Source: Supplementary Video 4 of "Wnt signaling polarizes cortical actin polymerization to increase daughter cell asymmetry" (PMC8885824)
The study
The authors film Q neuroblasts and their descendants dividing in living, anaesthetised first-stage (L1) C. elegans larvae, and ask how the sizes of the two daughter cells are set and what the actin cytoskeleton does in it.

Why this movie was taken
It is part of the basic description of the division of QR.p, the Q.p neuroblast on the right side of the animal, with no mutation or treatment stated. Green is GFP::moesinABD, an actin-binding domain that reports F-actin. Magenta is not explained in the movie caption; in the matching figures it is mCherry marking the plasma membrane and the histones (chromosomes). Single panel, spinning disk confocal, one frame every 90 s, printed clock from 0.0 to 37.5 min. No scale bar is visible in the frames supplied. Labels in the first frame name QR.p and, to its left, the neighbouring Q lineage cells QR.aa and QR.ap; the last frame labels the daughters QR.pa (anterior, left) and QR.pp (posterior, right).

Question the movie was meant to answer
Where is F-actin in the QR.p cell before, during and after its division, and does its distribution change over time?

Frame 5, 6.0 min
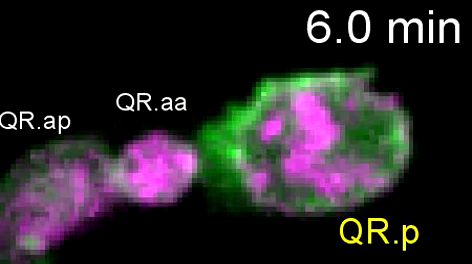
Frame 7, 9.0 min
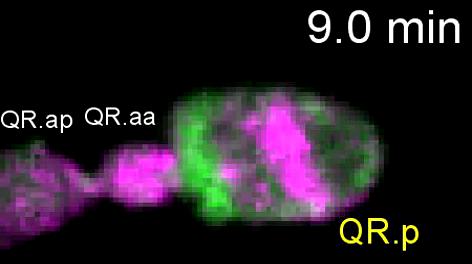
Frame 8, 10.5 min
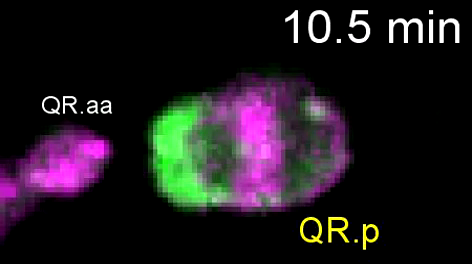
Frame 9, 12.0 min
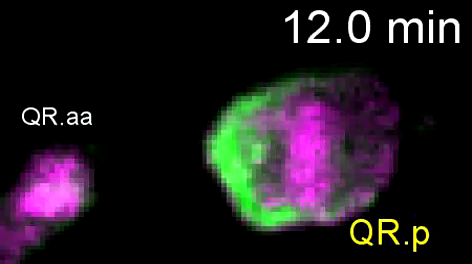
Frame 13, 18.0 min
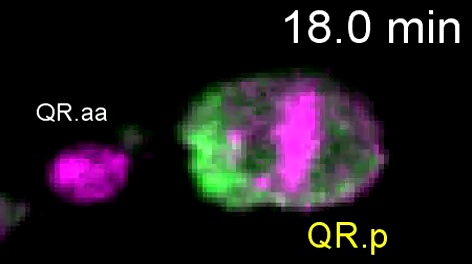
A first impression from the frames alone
F-actin polarity reverses to the future large-daughter side before visible chromosome condensation, and QR.pa inherits it. Seen: the strongest moesinABD signal is at the tapered rear at 0.0 min. It builds up in front from 1.5-3.0 min, before the chromatin visibly condenses at 4.5 min. The front bias then survives rounding, metaphase and furrowing, and at 37.5 min QR.pa holds nearly all the F-actin while QR.pp has almost none. Known: mitotic rounding usually evens out cortical actin, and contractile-ring actin lies at the equator, so a polar cap lasting from prophase through cytokinesis is neither. Inference: a polarity cue may set up a branched-actin cap that pushes out or softens the anterior membrane and helps enlarge QR.pa. A migratory front carried into mitosis would look similar.

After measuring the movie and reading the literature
Actin cap marks the future large daughter
In the one QR.p cell filmed here, the actin skeleton becomes concentrated at the front as the cell enters division and ends up mostly in the larger front daughter, which is what the authors themselves report from ten cells.

QR.p divides into a large anterior daughter, QR.pa, that makes neurons, and a small posterior one, QR.pp, that dies. The first reader saw F-actin switch from rear to front before chromosomes condense, stay there through division and pass to QR.pa.

The claimed order fails. In this one cell the front/rear ratio is 0.69, 0.80 and 1.05 at 0.0, 1.5 and 3.0 min, then 1.48 at 4.5 min, the same frame in which chromatin contrast jumps. Actin levels out before condensation and becomes front-biased together with it, at 90 s sampling.

The rest is there. From 4.5 to 28.5 min the front is brighter in 17 of 17 frames by the sector measure, median 1.90, but in 15 of 17 by rim mean, and the bias nearly vanishes at 25.5-27.0 min. At 37.5 min the QR.pa side holds 93% of green, against 81-90% in the two frames before. Focus adds to the swings. Membrane normalisation could not be tested in this movie because magenta includes histone.

A cap also forms in the one QL.p movie opened, and front WVE-1 and ARX-2 appear in one movie each. ARX-2 also has rear puncta, and its early front signal is confounded by QR.a. In the one wve-1 knockout cell the first frame still has a ratio of 1.46, after which there is no lasting cap. With ectopic egl-20 actin looks spread, by eye.

Cause and mechanism are untested by my measurements; they rest on the authors' perturbations. They report about 3-fold anterior F-actin with membrane near 1, n = 10; loss of WAVE brings the actin ratio to about 1 and the daughters from 2.7-fold to 1.2-fold; loss of apr-1 lowers both. Whether the cap pushes or softens the membrane, and whether its early phase matters, stays open.

This is the source paper's main result, and its Discussion cites this movie for actin asymmetry preceding spindle displacement. Fig. 1d even pictures the rear-bright start. Related polar branched actin is known in fly cells, and a Wnt-dependent actomyosin asymmetry in worm EMS.

What is left is small: in this cell actin is rear-rich first, where the text describes front-rich actin being lost, and its centre may move along one side to the front. That is 1 cell, no replicate, with one backward step; tilt or refocusing could mimic it. Fast volume imaging of several cells would decide.

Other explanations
1. Carried-over migratory front (about 5% as main cause). For: interphase QR.p has leading-edge actin (Supplementary Fig. S1c). Against: this cell starts rear-biased (2 of 3 frames), and nonmigratory QL.p forms the cap (1 of 1 movie; authors n = 10).

2. Focus, membrane amount or display artefact (under 5%). For: large swings, edge break-up in frames 9 and 16, rim-mean dips to 0.95. Against: 17 of 17 frames above 1 by sector; magenta is not front-enriched and is higher in QR.pp; authors' membrane A/P about 1.

3. Signal from neighbour QR.aa at the contact. For: it touches QR.p in several frames through 13.5 min. Against: the bias remains after they separate, e.g. 15-24 min.

4. The initial rear bias is a transient fluctuation or a tilted plane (about 50%, for that part only). For: one cell, two frames; the published interphase QR.p is front-rich; one QL.p frame also drops to 0.75. Against: 0.69 and 0.80 lie below all 17 mitotic values (minimum 1.03; by rim mean the mitotic minimum is 0.95), and the magenta rim shows no matching rear-to-front change.

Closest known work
Nearest: PMC8885824 (source; opened): same movie, cap, persistence, daughter size role and upstream Wnt cue. Left over: only the unremarked rear-bright start and possible rear-to-front shift, 1 cell.

PMC9928585 (opened, passages): fly sensory organ precursor; branched actin enriched at the pole of the larger daughter sets size, with optogenetics. Differs: fly, posterior pole, enrichment in late anaphase.

PMC10331462 (opened, passages): fly neuroblast; apical SCAR/Arp2/3 protrusions form on entering mitosis. Differs: most disappear at anaphase.

PMC8484649 (opened, passages): worm EMS; Wnt-dependent cortical flow and enduring F-actin/myosin difference between daughters. Differs: embryo; asymmetry arises near cytokinesis.

PMC8641948, PMC6524966 (abstracts only): cortical actomyosin flow to the apical pole in mitotic fly neuroblasts. PMC3072972 (abstract only): Arp2/3 cortical cap in mouse oocytes.

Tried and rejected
Whole-mask fifths: early masks merged neighbours. Sector ratios in a check: void, redone in a check. Green/magenta ratio: above 1 in all 26 frames, even the rear-bright ones, because magenta includes histone; not used, so membrane normalisation could not be tested here and rests on the authors' Fig. 1f. ARX-2 time course: QR.p could not be separated from QR.a; visual reading only. QL.p and wve-1 ratios use automatic masks of varying area (neighbour or separating daughter), so are supporting only. Ectopic egl-20 was not measured. Daughter volumes cannot be measured from single-panel 2D frames. Fig. 1d was matched to frames by eye. Search for the earlier WAVE/WASP Q-cell paper did not find it.

